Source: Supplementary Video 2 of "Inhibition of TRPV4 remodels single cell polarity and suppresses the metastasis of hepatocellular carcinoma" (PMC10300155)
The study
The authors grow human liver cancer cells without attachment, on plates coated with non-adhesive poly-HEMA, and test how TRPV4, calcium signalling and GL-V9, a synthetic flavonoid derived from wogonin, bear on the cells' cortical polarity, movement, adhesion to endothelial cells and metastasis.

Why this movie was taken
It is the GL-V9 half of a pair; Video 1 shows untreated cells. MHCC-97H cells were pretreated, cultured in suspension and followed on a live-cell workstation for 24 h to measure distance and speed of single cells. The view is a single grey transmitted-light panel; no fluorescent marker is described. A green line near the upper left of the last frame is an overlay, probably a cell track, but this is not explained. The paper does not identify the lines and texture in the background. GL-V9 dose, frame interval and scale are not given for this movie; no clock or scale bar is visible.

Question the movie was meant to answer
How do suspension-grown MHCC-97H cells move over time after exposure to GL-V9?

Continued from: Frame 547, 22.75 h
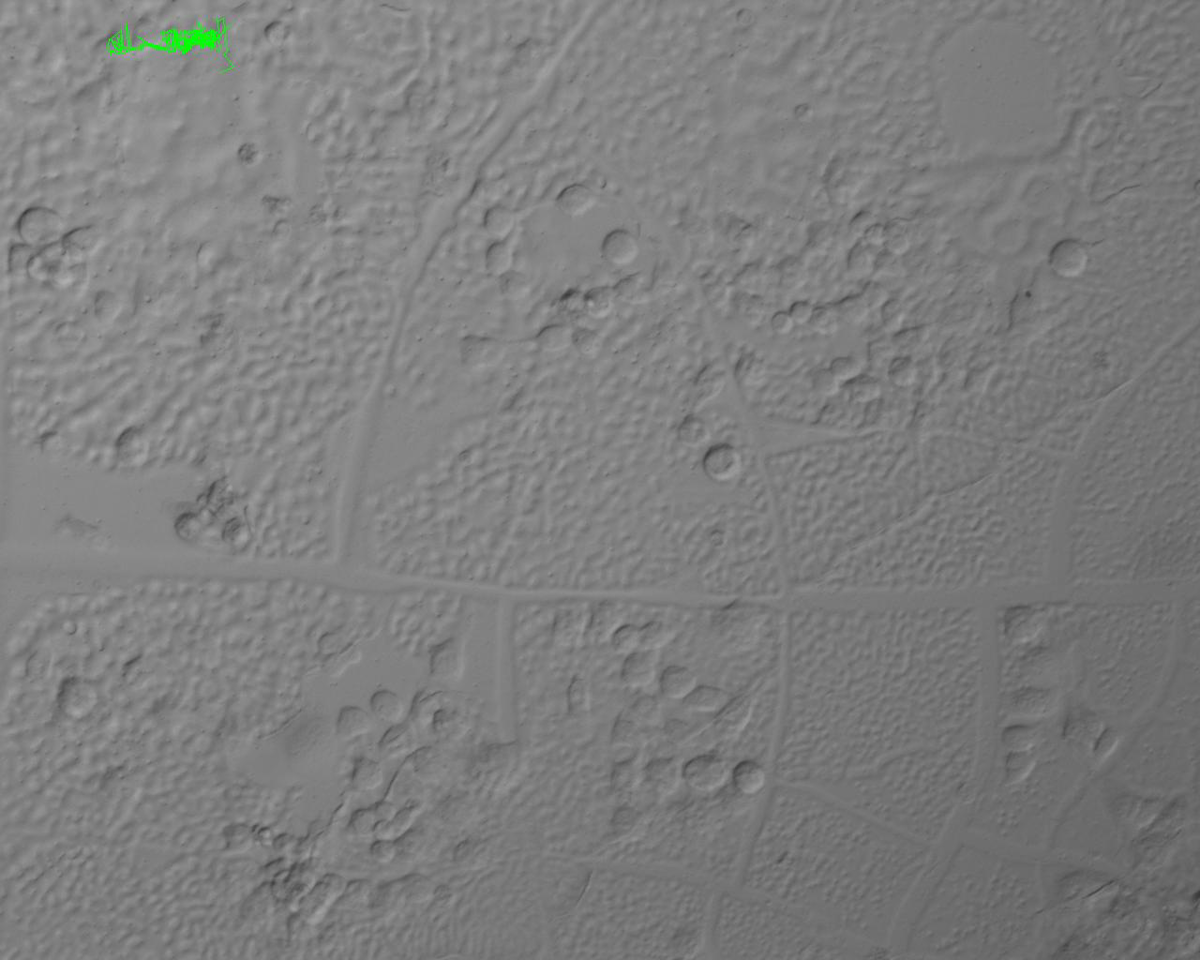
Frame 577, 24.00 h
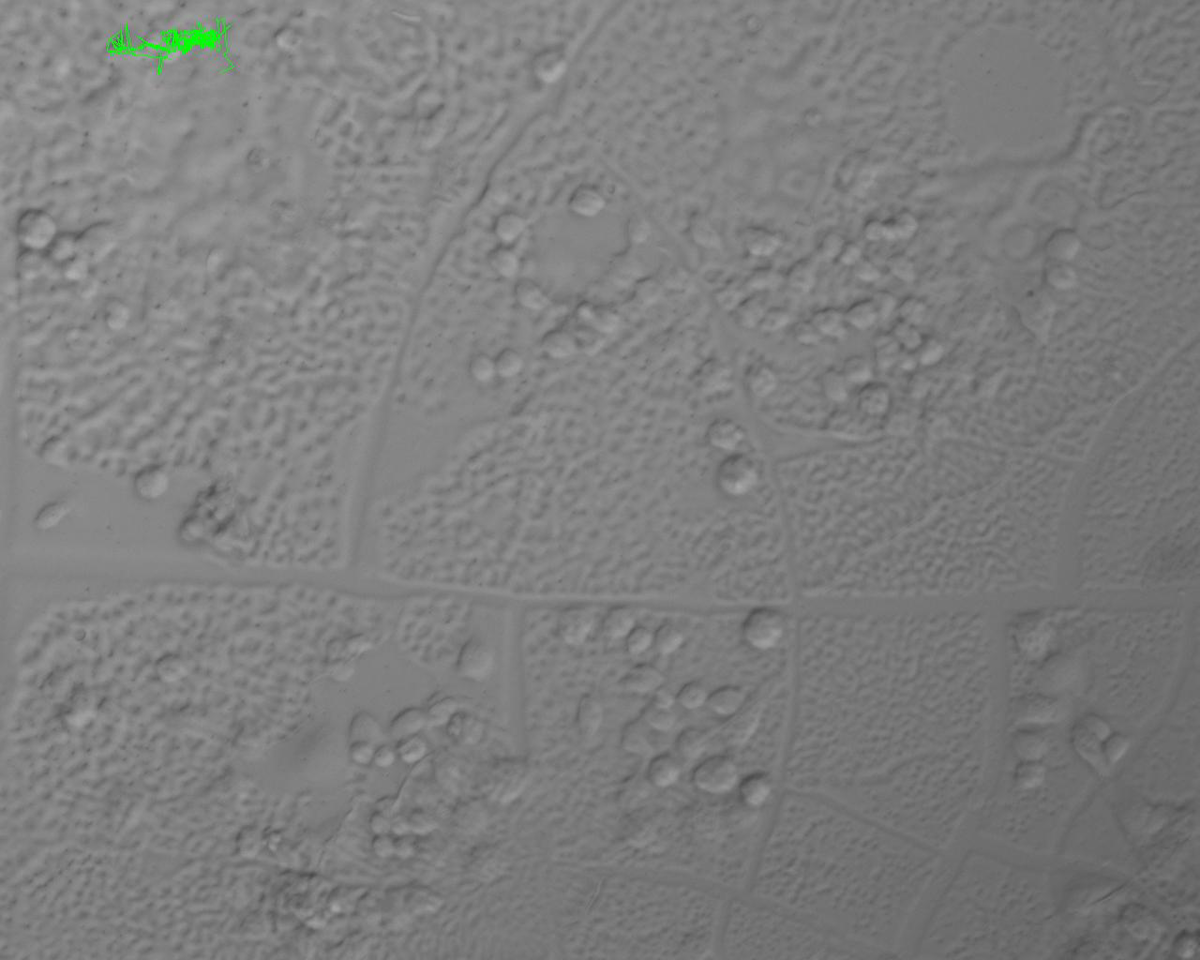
At least four MHCC-97H cells divide within about an hour, strengthening the evidence that GL-V9-treated cells still proliferate under weak anchorage. The sphere on the patch beside the upper central cluster lengthens and is a pair by 23.08 h. The large sphere beyond the upper right cluster becomes two touching bodies by 23.17 h, and they stay paired. Beside the upper central cluster, the angular cell loses its thin process, is a sphere by 23.21 h and a pair by 23.54 h: mitotic rounding, then cytokinesis. The process was therefore more likely cellular than a crease. Another sphere in the upper right cluster becomes a pair by 23.58 h. An angular cell beside the lower-left patch rounds by 23.42 h and is replaced by two small bodies by 23.83 h, probably also division.

Changed focus exaggerates roundness elsewhere. The body on the smooth strip reverses away from the wrinkled group and becomes a compact oval, favouring an intact cell over a fragment.

The track turns back toward its starting area and adds a short spur, ending only about two cell diameters from where it began. This cell shows no sustained migration.

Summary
Poly-HEMA limits integrin anchorage, so at first actomyosin cortical tension keeps MHCC-97H cells round, while contacts between cells, probably cadherin-based, hold them in clusters. In the first 0.6 h, singles drift together and some lodge against neighbours. From about 2.3–2.6 h, cells at cluster edges flatten, and by 4.8–5.3 h some crawl about one cell diameter out of their clusters, one behind a broad lamella. Gripping and rounding recur, most broadly around 15 h on the lower-left smooth patch, a gap in the coating present from the start. From about 5 h, and often after 7.5 h, flat or angular cells round up and cleave into equal pairs; more than 20 such sequences are visible. A few unusually large spheres instead become several lobes at once (5.1, 10.9, 16.6 and 21.1 h). Clusters loosen from about 4 h and are open groups by 18.92 and 24.00 h, through weak contacts, substrate traction and added daughters. A few cells become granular, dark and shrunken, notably in the left trio after 5 h and near the coating seam after 6.2 h, suggesting apoptosis. Death and proliferation coexist.

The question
Partly answered. After GL-V9, most cells move locally and intermittently: they jitter, roll, exchange neighbours, or briefly spread and crawl about a cell diameter before rounding or reversing. The longest early displacements, by 0.58 h, look like flow or rolling. The one tracked cell stays within about 4.5 by 2 cell diameters and ends about two diameters from its start; some late jumps look like tracking error. In the untreated companion movie, the one tracked cell covers about 8 by 6 cell diameters in long, persistent runs, if pixel size is the same. That difference fits reduced movement after GL-V9, but with one track each and no scale, population speed and the drug's effect cannot be judged. Untreated cells also spread and divide, so neither behaviour is specific to GL-V9.

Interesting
1. Cells repeatedly grip, crawl and round up at smooth patches. Gaps in the poly-HEMA could permit weak integrin adhesion, so the cells are probably not fully detached. I am fairly confident of the spreading, less of the gaps. Paxillin and labelled-fibronectin imaging, with a coating check, would test this.

2. Clusters open over hours while their cells divide. Weak cadherin junctions, substrate traction and proliferation could each contribute. I am confident of the loosening and the divisions, not of their shares or any link to GL-V9. E-cadherin imaging with a division block or contractility blockers, in treated and untreated cells, would separate them.

3. Large spheres sometimes become three or more bodies, and one leaves a ragged, probably dying cell (5.1–5.7 h), while ordinary spheres make equal pairs. Multipolar mitosis of polyploid cells could link division to death; blebbing is the alternative. I am only moderately confident. A histone reporter with a caspase-3 sensor and lineage tracking, with an untreated control, would test it.

